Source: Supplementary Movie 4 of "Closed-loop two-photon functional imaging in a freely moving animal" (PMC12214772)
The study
The authors build a two-photon microscope that follows one neuron in real time while imaging the volume around it, and use it on the central nervous system of unrestrained, crawling Drosophila larvae.

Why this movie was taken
It is a control. R36G02-Gal4 drives GFP (green, calcium-insensitive, in place of a calcium indicator) and mCherry (red, calcium-insensitive reference) in interneurons of the ventral nerve cord (VNC). Left: infrared view of the larva, offset to add back stage motion; pink marks an approximate tracked location and its path; the white square on the body is a laser artifact; a behaviour label is at top right. Scale bar 1 mm. Right: projections of the volume along three axes, GFP above and mCherry below, with colour bars of count rate (0-14.0 and 0-3.8 MHz). Scale bar 50 µm. Volumes were registered to a template and intensity-corrected using the red channel. The printed clock runs from about 2704 to 2899 s. Larval stage and VNC orientation are not stated for this movie.

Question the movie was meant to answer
How, if at all, do the green and red signals in the VNC vary as the larva moves, when neither label senses calcium?

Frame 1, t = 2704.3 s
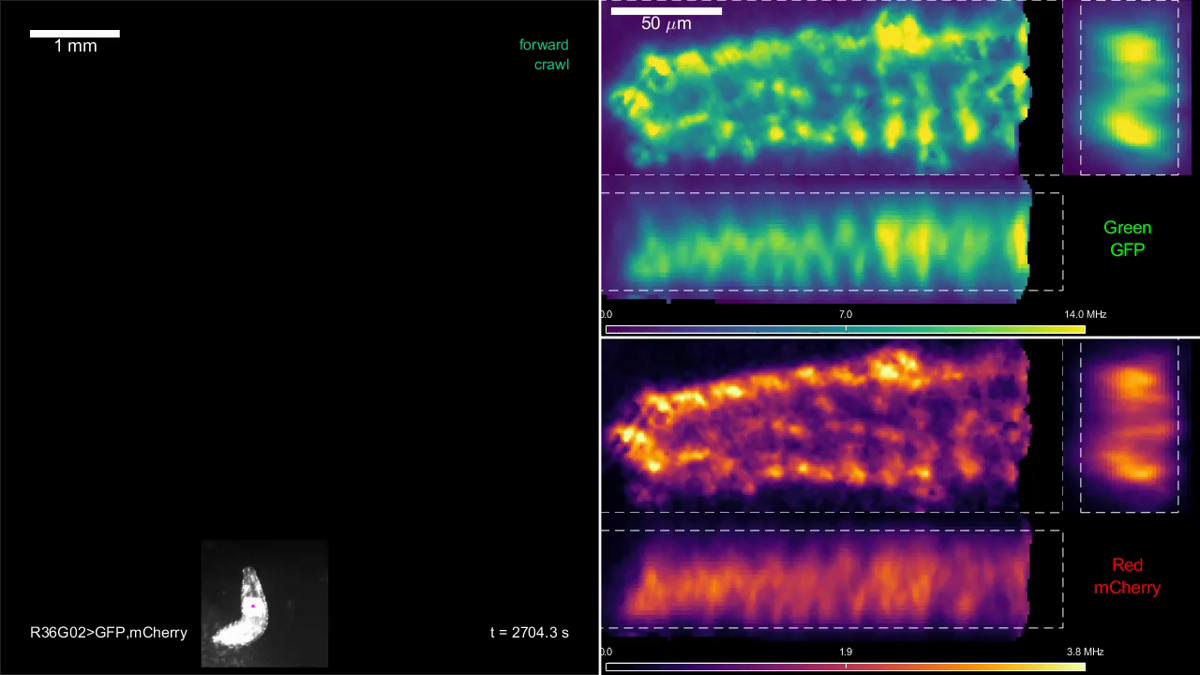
The system is the ventral nerve cord (VNC) of a freely crawling fly larva, the segmental cord that drives the body-wall muscles. In larvae generally, forward crawling arises when motor activity passes from tail to head through successive segments, each contracting in turn. Other work places A27h, excitatory premotor interneurons active in forward waves, within the R36G02 pattern, so a calcium indicator here might be expected to report a travelling wave.

These neurons instead carry GFP and mCherry, which are both blind to calcium. The cord still shifts and deforms inside the contracting body, so any wave-like brightness change would have to come from movement, optics or imperfect correction, not from calcium activity.

The larva, about 1 mm long and bent, is labelled as crawling forward; one frame cannot show a contraction wave. Its labelled neurons form two lateral bands joined by finer neurites, with repeated clusters that fit a segmental plan. The bands converge on a tapered tip, probably the posterior end of the cord. GFP and mCherry share most of this layout, including a bright lateral cluster, but some clusters on the opposite side are relatively stronger in GFP. Such standing differences probably reflect expression, protein maturation or optics, and they set the baseline for later frames.

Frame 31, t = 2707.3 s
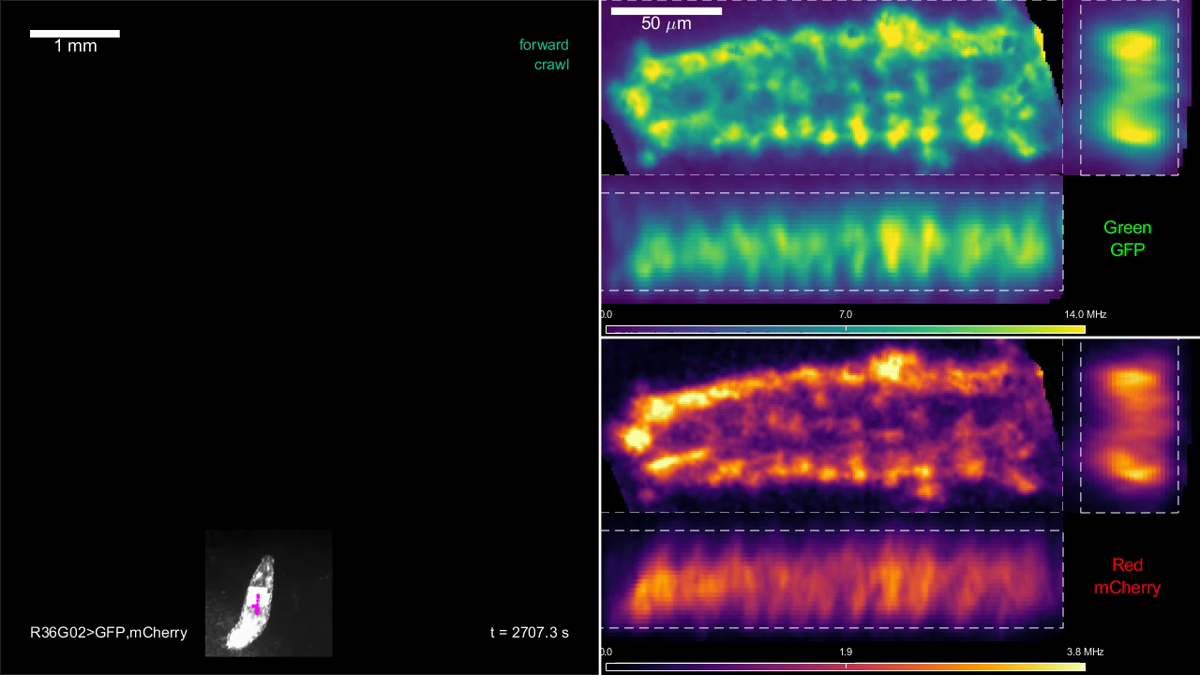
The larva takes a forward step: its body unbends and its narrow leading end, probably the head, advances with the tracked region by roughly a tenth of a millimetre. The cord is carried along by the body wall. For about the first second the labelled neurons hold a fairly steady pattern. Around 2705.8 s, while the tracked region is still at rest, the pattern is lost both near the tapered tip and far ahead of it, and by 2706.2 s GFP and mCherry are dimmer and blurred across much of the cord. The clusters are largely back by 2706.5 s, just before the step, and sharp by 2707.3 s.

Because both calcium-blind proteins lose and regain contrast together, the neurons themselves have probably not changed. More likely the cord moved or deformed faster than a volume could be scanned: the uncorrected version of this recording is also blurred at this moment. The recovery within about a second argues against bleaching or protein turnover. The match is imperfect: in the inner neurite streak beside the tip mCherry loses nearly 40% but GFP only about 15%, so a ratio of the two would briefly rise there and could pass for activity.

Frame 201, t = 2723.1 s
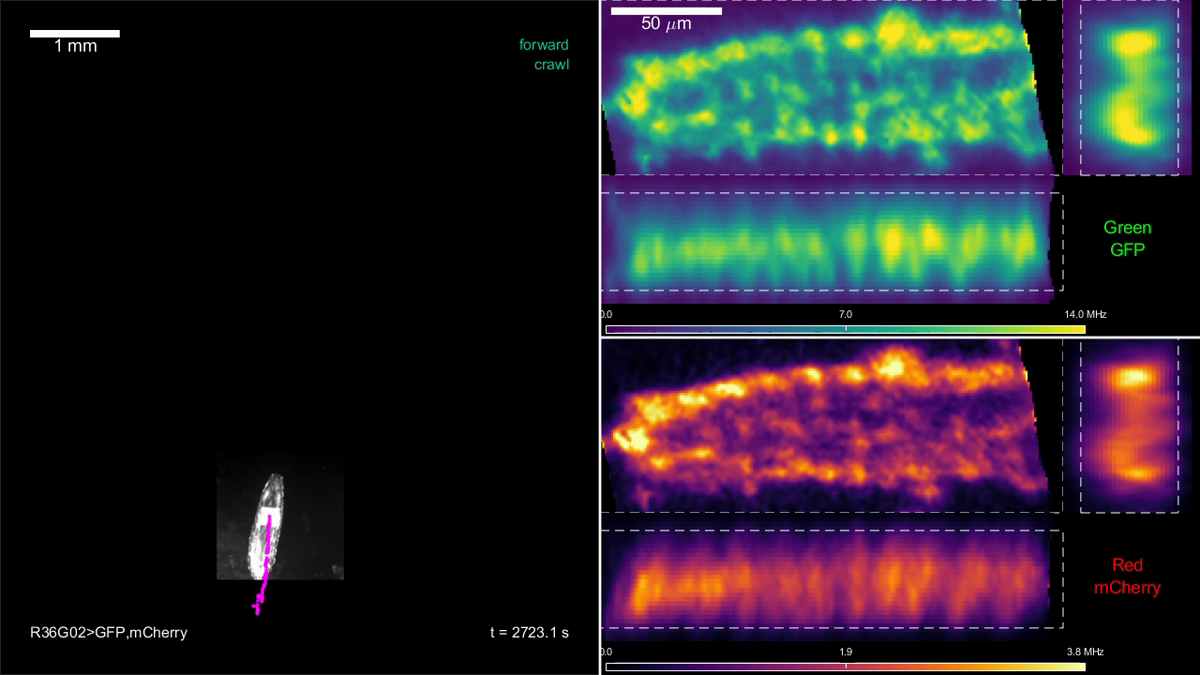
The larva crawls forward by regular strides, moving about 0.9 mm in 16 s in seven discrete advances of roughly 0.13 mm, one every 2.3–2.6 s. The narrow end leads throughout, which supports calling it the head. Each advance probably marks one contraction wave along the body wall, although the wave itself is not resolved.

The cord's labelled neurons lose contrast in both GFP and mCherry once per stride, at about 2708.4, 2710.6, 2712.9, 2715.1, 2717.6, 2720.0 and 2722.3 s, and recover each time within about a second. At 2715.2 s, for example, lateral clusters on one side merge into a lengthwise streak. The loss begins while the tracked region is paused, and the step follows about 0.4–1.1 s later. Calcium cannot explain this, and repeated recovery argues against bleaching; each stride probably displaces and deforms the cord during scanning.

The inner streak beside the tail tip falls by about 35–40% in mCherry but only about 20% in GFP. A ratio to mCherry would therefore rise locally with every stride, a false "activity" pulse in cells that cannot report calcium.

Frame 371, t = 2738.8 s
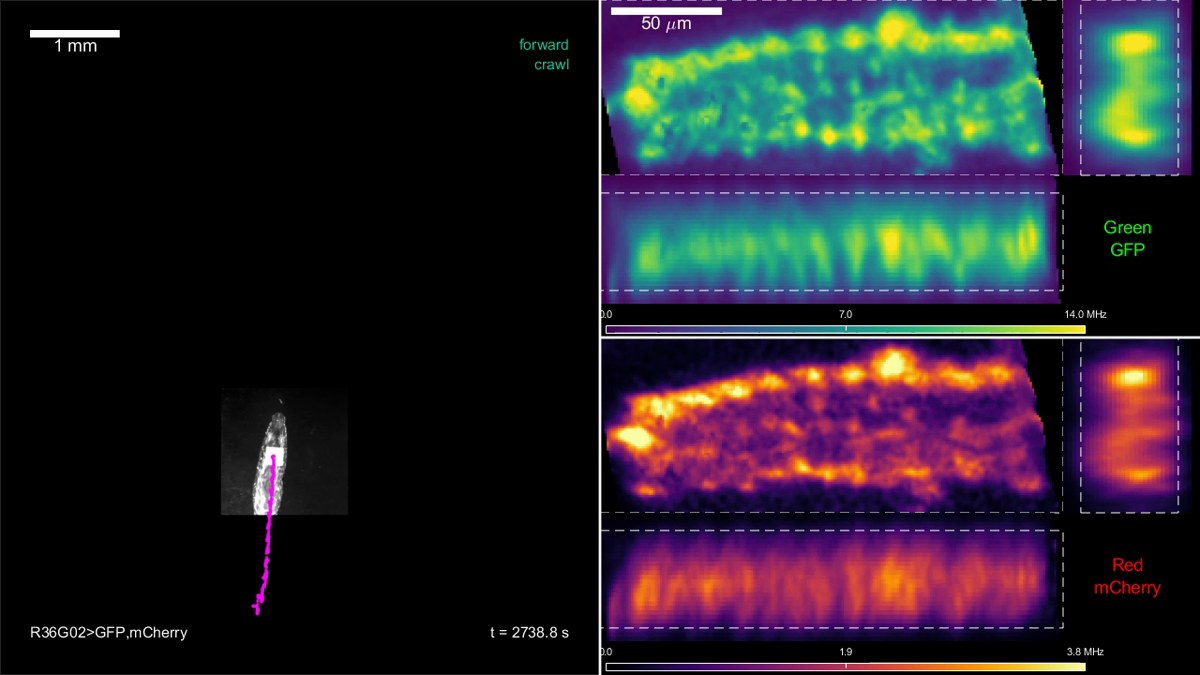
The larva keeps crawling forward, carrying its cord about 0.7 mm in 16 s in steps of 0.11–0.15 mm. Its strides are slowing slightly, from one every 2.6 s to one every 3 s, and the short halts, as near 2732–2734 s, are the normal pauses between steps.

The labelled neurons leave and regain the same segmental pattern with each stride, near 2724.9, 2727.4, 2730, 2733 and 2736 s, and between these dips the pattern is nearly constant. By 2738.8 s the next has begun in both GFP and mCherry: the tip cluster rounds up, the short inner streak beside it fades, and clusters farther along the opposite side stand out. Calcium-blind neurons would not be remodelled this quickly; probably this part of the cord tilted or bent beyond what registration could undo.

The weaker mCherry on that side persists throughout, favouring a standing expression or optical difference. The larva's rear also now leaves the infrared view, so the earlier 1 mm body length was an underestimate.

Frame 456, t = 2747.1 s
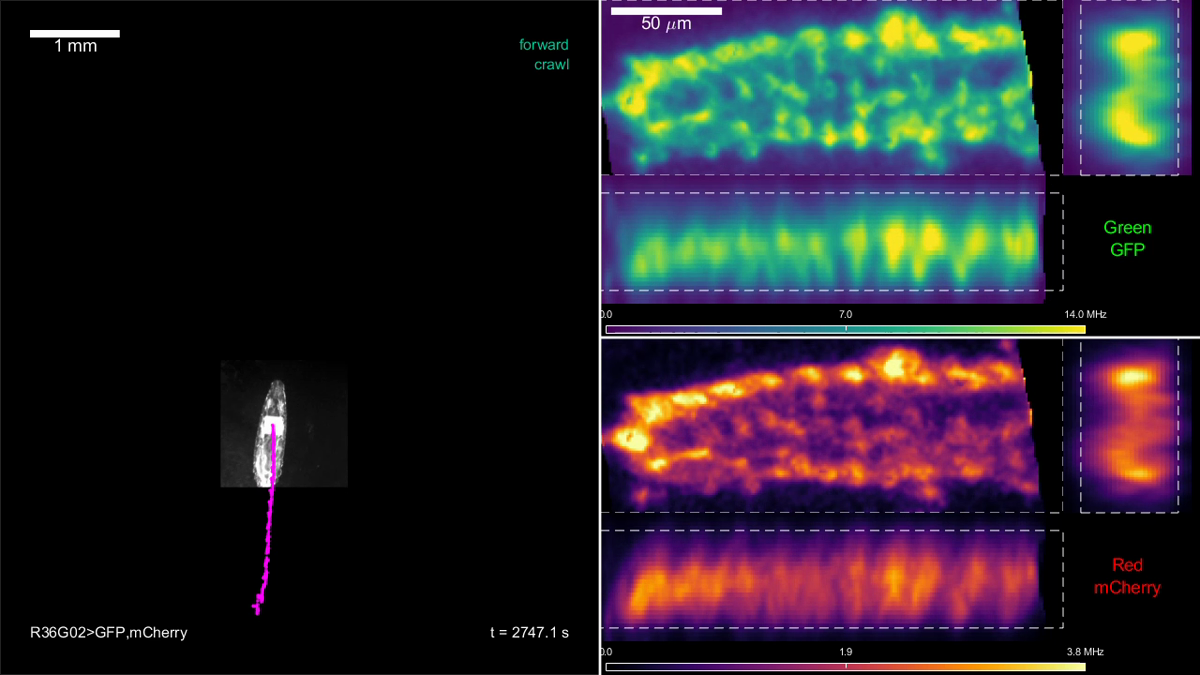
The larva keeps crawling forward, carrying its cord about 0.3 mm in 8 s in steps of about 0.12 mm, while the labelled neurons at the tapered, probably posterior, end are disturbed and restored once per stride. The inner streak beside the tip is back by 2740.3 s, weakens at 2741.8 s, and is clear again at 2744.5 s. At 2745.6 s it vanishes and the tip dims and breaks up in both GFP and mCherry, yet by 2747.1 s the same pattern has returned.

This reversal supports passive bending, tilting or sliding: neurites are not dismantled and rebuilt in 1.5 s. The disturbance comes about 3.4 s apart, and each time a forward step follows it within about 1.5 s, so it belongs to the stride. Nor does it stay at the tail: over strides of this pace, clusters ahead of the landmark lose their pattern about 0.4–0.8 s after the tail does, when the tail is already recovering. The landmark cluster is the steadiest part, dimming by only a few per cent. In a calcium recording, such a dip and rebound, if uncorrected, could mimic rhythmic activity starting posteriorly.

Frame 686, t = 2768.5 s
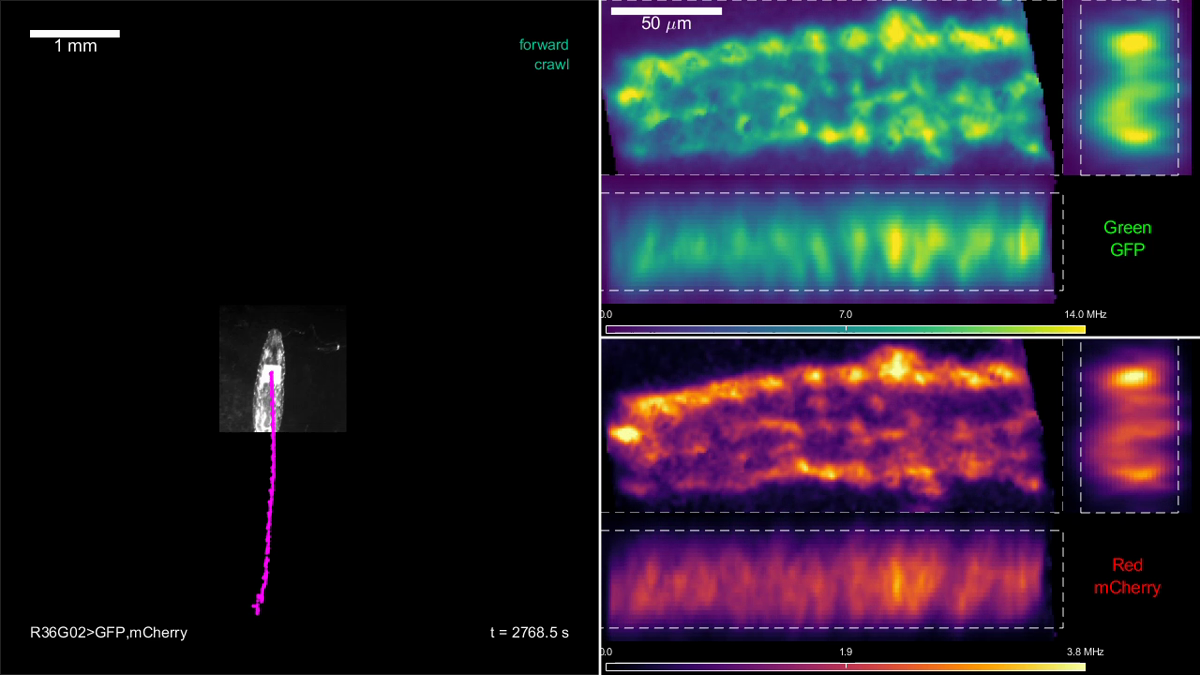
The larva keeps crawling forward but more slowly, carrying its cord about 0.6 mm in 21 s, roughly two-thirds of its earlier pace. It does so mainly by striding less often: steps are still 0.10–0.12 mm, but now come every 3.4–4.1 s. This fits other work, in which crawling larvae change speed chiefly by lengthening the interval between contraction waves [PMC10409504].

The labelled neurons lose and regain their segmental pattern with each of these strides, near 2749.3, 2753.0, 2756.4, 2760.2, 2764.1 and 2768.5 s, and hold it steadily in between. At 2768.5 s the inner streak disappears, the tip shrinks to a compact spot and nearby signal falls in GFP and mCherry, while the opposite row stands out as lengthwise streaks farther forward. The uncorrected recording shows the same state: the landmark row stays beaded while the tail part of the opposite row fades. One side failing while the other stays crisp suggests a roll or tilt of the cord rather than uniform sliding. Such repeatable distortion matters more than random noise, because posterior dimming paired with an apparently prominent mid-cord row could resemble activity moving forward through segments.

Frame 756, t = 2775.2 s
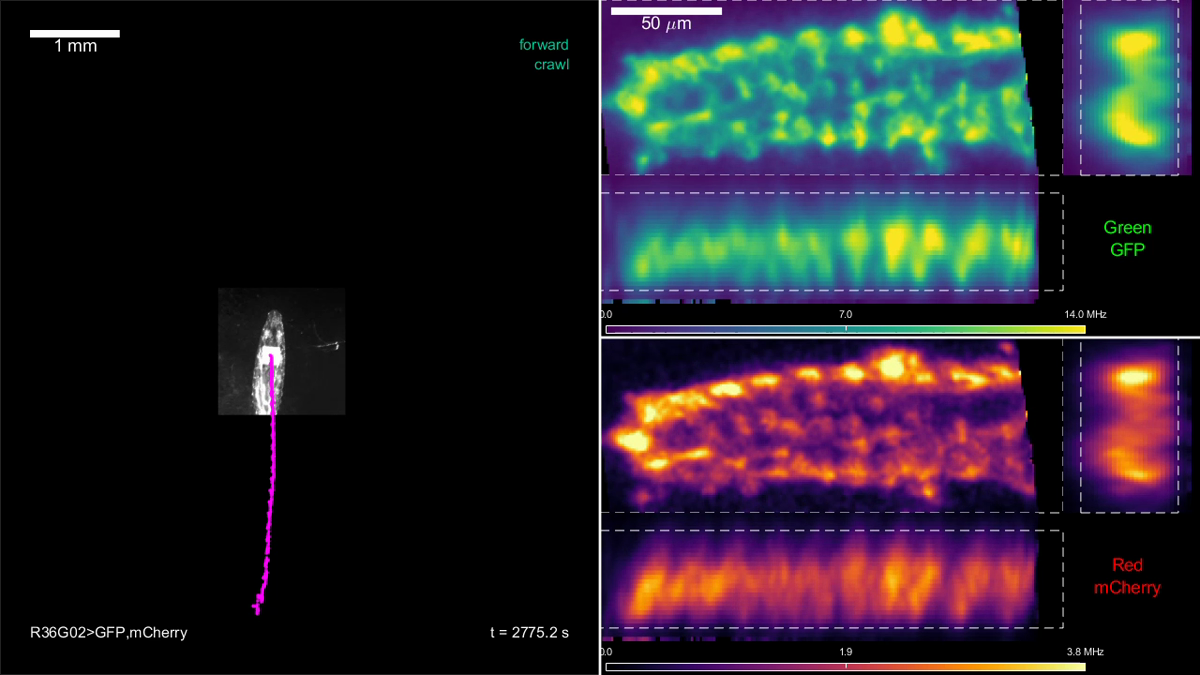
The larva keeps crawling forward at its recent slow pace, carrying its cord about 0.2 mm in 6.7 s, and the posterior cord passes through the deformed posture once more. The inner streak and tip are restored in both GFP and mCherry by 2769.6 s and begin to soften at 2771.8 s. At 2773.0 s they fade while the row opposite the landmark cluster stands out farther forward, nearly matching 2768.5 s. By 2774.1 s the resting pattern is largely back.

The two deformed moments are about 4.5 s apart, and each is followed within about 2 s by a forward step of roughly 0.1 mm, so the distortion again comes early in the stride. Probably the tail end of the cord is displaced early in each contraction cycle, before the tracked region advances. At strides of this pace the inner streak loses about 45% of its mCherry but only about a quarter of its GFP, so their ratio briefly rises by more than a third. A stride-locked artifact of this kind is the hardest to separate from true motor-related calcium activity.

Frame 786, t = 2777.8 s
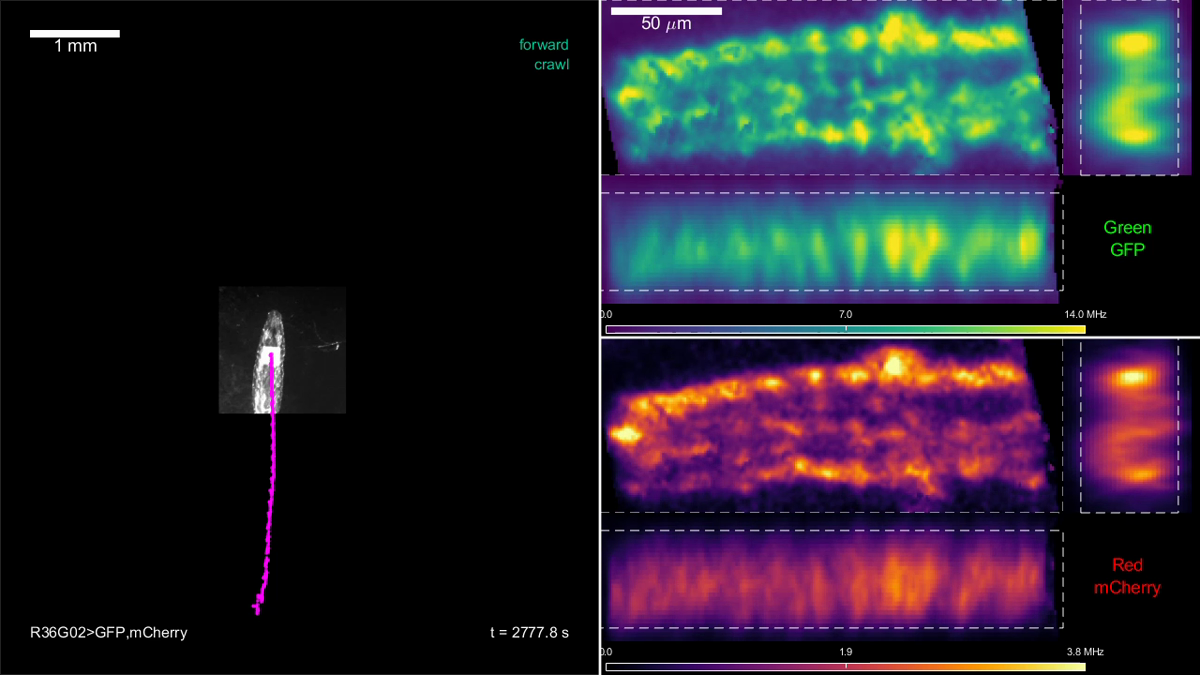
The larva seems to be between advances: its tracked region moves by no more than a few hundredths of a millimetre, yet the posterior cord enters the deformed posture again. GFP and mCherry hold the resting pattern through 2776.3 s. By 2777.1 s the inner streak is softening, at 2777.5 s the tail end breaks into grainy fragments, and by 2777.8 s the streak is gone, the tip is compact and the mid-cord row opposite the landmark cluster stands out.

Deformed moments at 2768.5, 2773.0 and 2777.8 s are now spaced about 4.5–4.8 s apart, strengthening the link to a repeating body movement. Onset while the tracked region is nearly still fits the suggestion that the tail is displaced first, as expected if a wave starts posteriorly, though no contraction is visible. The scanned edge also slides and tilts by several micrometres against the template, so registration is probably compensating for cord shift or shear but failing at the tail. mCherry loses much of its posterior signal too, without any calcium dependence.

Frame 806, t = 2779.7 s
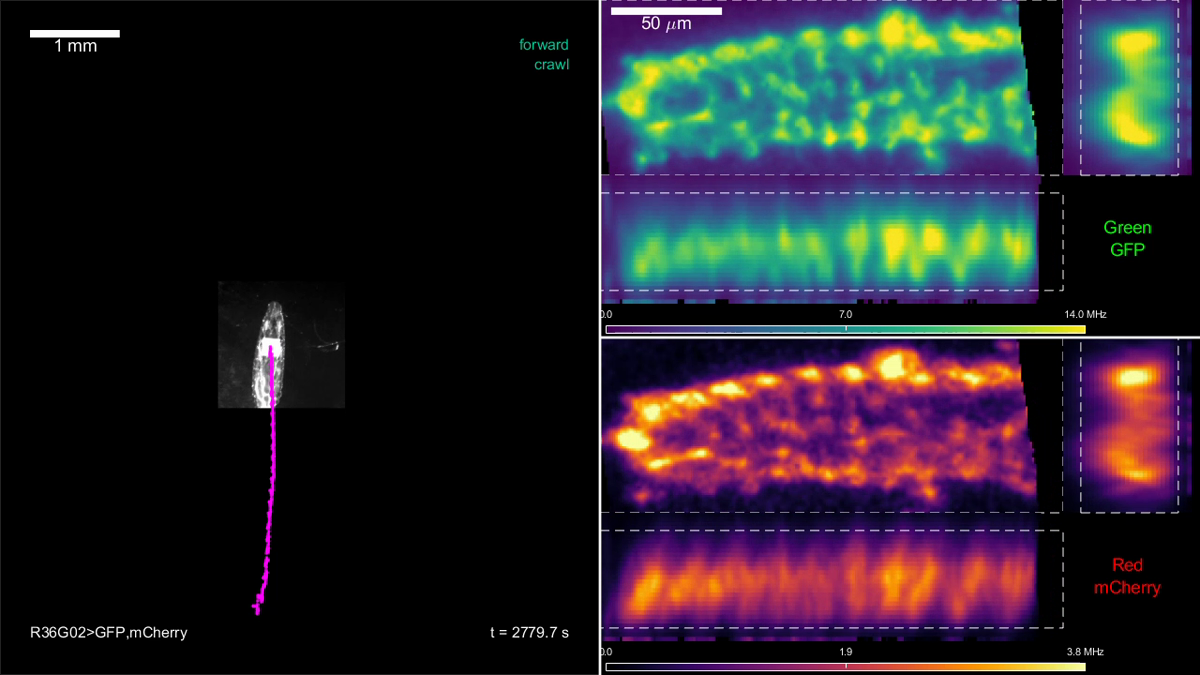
The tail end of the cord springs back from its deformed posture before the larva's tracked region steps forward, while the disturbance passes to the front of the imaged cord. At 2778.2 s the labelled neurons look grainy and dimmer in both GFP and mCherry. By 2778.6 s the tip and its adjoining lateral clusters are bright and the tail pattern is almost restored, yet clusters ahead of the landmark are then at their most disturbed; they are back by 2779.3 s. Similar graininess preceded the deformed moment, so the cord probably moves fast into and out of a posture held at the tail for well under a second.

The tracked region then advances by just under 0.1 mm, mostly after 2779.0 s. The disturbance thus runs from tail to head within about 0.8 s and ends with the step, as expected if a forward wave displaces successive parts of the cord, although the contraction itself remains unseen. The scanned edge slides by roughly 10 µm and loses some tilt, yet the restored pattern stays sharp. Registration therefore tolerates considerable displacement; rapid or uneven deformation is probably what leaves these brief, false signal changes.

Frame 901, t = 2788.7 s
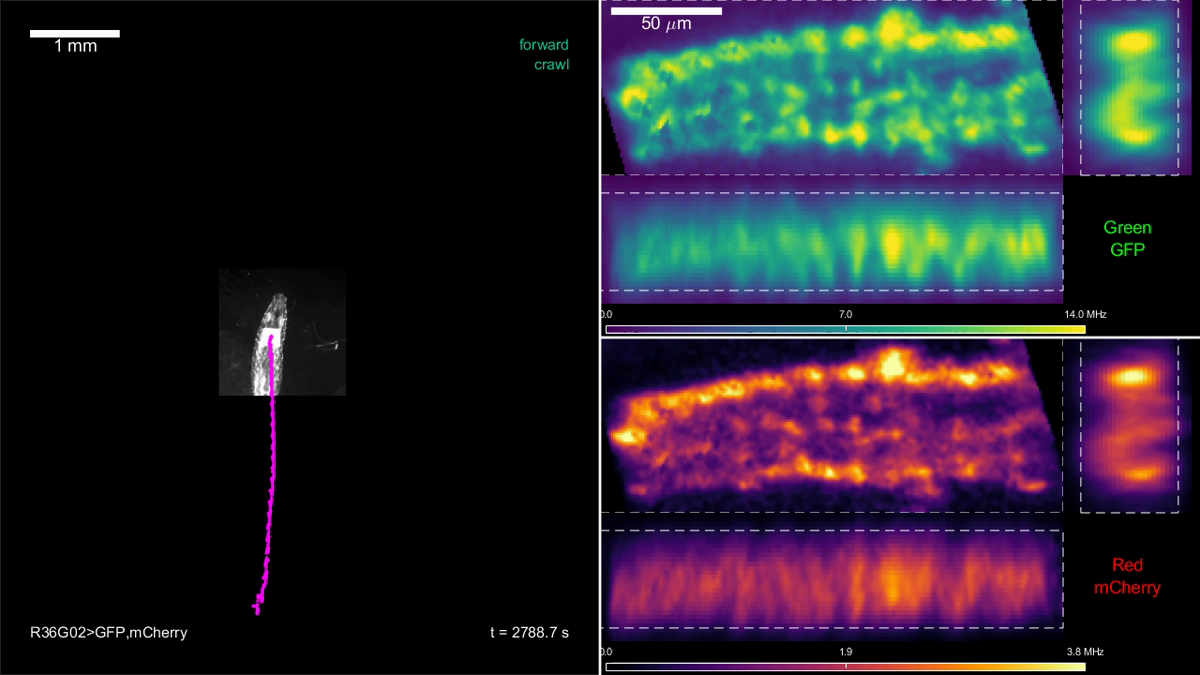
The larva still crawls forward but slows, advancing its tracked region only about 0.1 mm in 9 s, while the tail end of its cord is disturbed with each of two strides. The labelled neurons keep the resting pattern at 2781.2 s, soften from about 2782 s and are fully deformed at 2783.0 s, with the inner streak down by nearly half in mCherry; they are restored by 2785 s, after a step of just under 0.1 mm. By 2788.7 s the deformed posture is back: the streak is gone, the tail breaks into fragments and the mid-cord row opposite the landmark stands out. The scanned edge tilts further, so the cord has probably rotated or sheared while the landmark stays put.

The distortions at 2777.8, 2783.0 and 2788.7 s are about 5.2 and 5.7 s apart, so their spacing lengthens as the strides slow, rather than keeping a fixed rhythm.

At 2788.7 s the mid-cord row keeps its usual brightness in both proteins; it is prominent because the tail beside it dims. There mCherry falls much more than GFP, so dividing by mCherry would create a false posterior rise.

